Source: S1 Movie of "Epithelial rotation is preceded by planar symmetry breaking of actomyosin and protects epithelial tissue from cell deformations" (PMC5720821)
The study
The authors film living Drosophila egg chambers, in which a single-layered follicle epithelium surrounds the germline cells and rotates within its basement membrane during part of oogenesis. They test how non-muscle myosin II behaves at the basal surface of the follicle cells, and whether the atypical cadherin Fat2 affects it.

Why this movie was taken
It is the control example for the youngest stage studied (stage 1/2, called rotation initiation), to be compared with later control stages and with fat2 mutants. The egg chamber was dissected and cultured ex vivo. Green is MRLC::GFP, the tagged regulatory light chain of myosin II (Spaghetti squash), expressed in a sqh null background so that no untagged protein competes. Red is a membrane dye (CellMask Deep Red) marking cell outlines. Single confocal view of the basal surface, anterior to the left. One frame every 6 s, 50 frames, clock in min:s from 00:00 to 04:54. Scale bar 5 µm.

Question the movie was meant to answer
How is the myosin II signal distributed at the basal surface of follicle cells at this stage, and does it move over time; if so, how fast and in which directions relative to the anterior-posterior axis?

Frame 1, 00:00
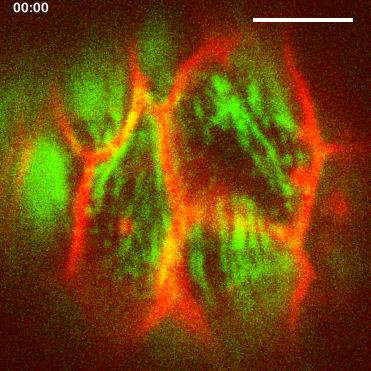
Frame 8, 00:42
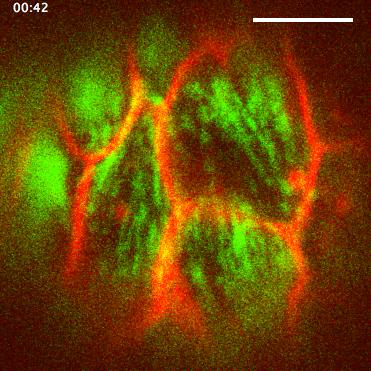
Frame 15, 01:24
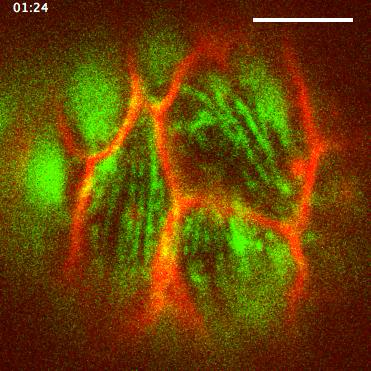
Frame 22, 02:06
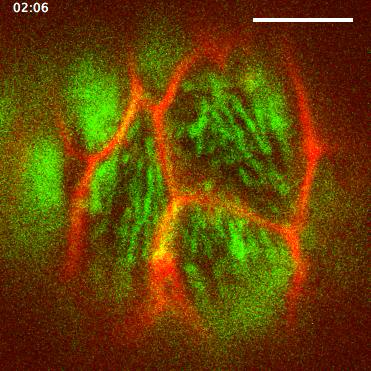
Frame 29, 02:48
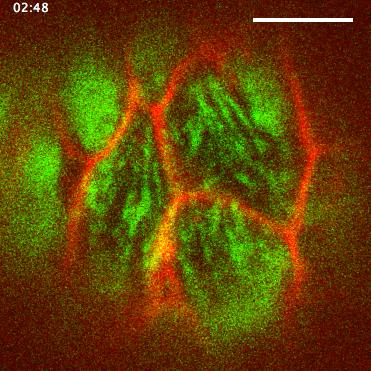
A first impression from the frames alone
The broad membrane overlap resolves onto the larger-cell side, like one crawling step of the lower cell. Frames: at 00:00 this border is a broad membrane band crossed by MRLC::GFP streaks continuous with the lower cell's array. Over the movie it becomes a thin line lying near the band's original far edge, on the larger-cell side, while the near edge disappears. Inference: this fits a sheet of the lower cell already under or over the larger cell, with the larger cell's overlapped margin then letting go. It fits less well with the lower cell withdrawing its own protrusion, the reading the notes favoured. Known: later follicle cells crawl across the anterior-posterior axis by coordinating one cell's front with its neighbour's rear. A single-border step before visible rotation would be a building block of collective motion. A tilted junction refocusing could look similar.

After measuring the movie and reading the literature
One early egg-chamber cell border catches up locally
In one fly egg chamber at the stage when rotation starts, one of six measured cell borders sharpens from a broad band to a line and moves about a micrometre while the myosin inside the band flows the other way, which may be part of a crawling step by one cell, although a change of focus or tilt cannot be excluded.

What cannot be tested comes first: the movie is a single plane with every cell labelled, so depth, ownership of the membrane and release of the larger cell's margin are untested. This is one border in one chamber, and no second control stage 1/2 movie exists in the set.

The observation holds. The border between the larger and lower cells starts as a band up to ~1.9 µm wide and ends as a ~0.65 µm line. At x=200-227 the lower-cell edge sweeps up 26-28 px while the far edge moves 2-7 px. The bright peak travels 1.04 µm, at 0.44 µm/min over the first 90 s. The shared corner rises 1.1 µm; 5 of 5 outer corners end within 3 px vertically. Bleaching narrows borders somewhat but cannot move a corner.

Myosin gives a clue to ownership. MRLC::GFP in the far half of the band flows down, towards the lower cell, at 0.52 then 0.72 µm/min, while red in the same box moves up and the larger cell's myosin hardly moves. The flow is downward in 4 of 4 sub-boxes in both windows and survives subtraction of red bleed-through; 0 of 5 other borders show it consistently. I infer that the lower cell's cortex already reached the far edge and the junction then caught up. That agrees with the reader's direction, and with retrograde myosin reported at this stage. It is at most half a step: no front extension was filmed.

Several results count against it. The GFP limit recedes on the right; red flow there changes sign, and lower-core flow is near zero at first; longer lags are unreliable in the second window. Focus is the serious rival. Larger-cell texture sharpens over about the same frames, other regions blur later, and the wedge/lower border narrows too. In fat2 stage 1/2 a broad band collapses in a step amid large frame jumps. Opposite myosin flow makes focus alone less satisfying but does not exclude it. I put the catch-up at ~50% and focus at ~35%. No clean repeat was seen in 5 other movies, three of them judged only by eye.

All main and supplementary figures were viewed; none shows the event, and membranes were registered to hold them static before flow angles were measured. The nearest paper, PMC12424739, reports protrusion-driven basal motility before rotation in delayed stage 5 chambers; PMC9576270 reads dye bands as protrusions. What is left as new is a single possible example at stage 1/2. A z-stack movie with mosaic membrane label would decide.

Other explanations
(1) Refocus or roll through a tilted junction, ~35% as main cause. FOR: large-cell texture rises 10.1 to 13.8 with 50% at frame 11, near the border's frame 14; lower core later falls 13.2 to 5.9 and the larger cell's upper right 20.5 to 4.7; the wedge/lower border narrows too; 1 fat2 band collapses amid focus jumps; the nearly fixed far edge meets the finding's own refutation wording. AGAINST: smooth course, 5 of 5 outer corners hardly displaced vertically, most of the sweep precedes the main focus loss. The opposite GFP flow does not exclude it, since myosin could flow while a tilted junction is refocused. (2) The larger cell's tail lay under the lower cell and retracted, ~12%. FOR: the bright near edge is what withdraws. AGAINST: GFP crosses it and flows towards the lower cell. (3) Withdrawal of the lower cell's protrusion alone, ~3%: the far edge does not move down, although GFP recedes on the right. (4) Bleaching/saturation alone, <1%. Motion and refocus may both contribute.

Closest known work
PMC12424739 (passages opened): before rotation in delayed-migration stage 5 egg chambers, basal centroids move dynamically while apical ones are static, driven by protrusions acting on the cell and its neighbours, Fat2-dependent; normal rotation starts at stage 1. Same: local basal motion before or at onset. Different: stage 5 with fat2 RNAi delay, centroids, no myosin flow in the passages read. PMC9576270 (passages opened): membrane-dye bands at interfaces measured as protrusions across a neighbour, with extension and retraction; fewer and unpolarised in fat2. Different: migrating control epithelia, no junction catch-up in the passages read. PMC5720821, source: retrograde myosin at stage 1/2. PMC11829772: abstract only. Left as new: one junction shift with opposite myosin flow in one stage 1/2 control chamber.

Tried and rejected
Whole-field drift: 0.2-1.4 px per block, not local. Bleaching/saturation: modest narrowing only. Frame jumps: none in S1. Ownership from the GFP limit alone: inconclusive, it recedes on the right. Red bleed-through as the source of the GFP flow: rejected, regression keeps the flow. Haze-extent test for a uniform plane shift: mixed. Width metric in fat2 S4: noisy, no rate quoted. Red flow in the right half: sign unstable, not used. Search for Semaphorin/Plexin/Lar gave nothing closer.

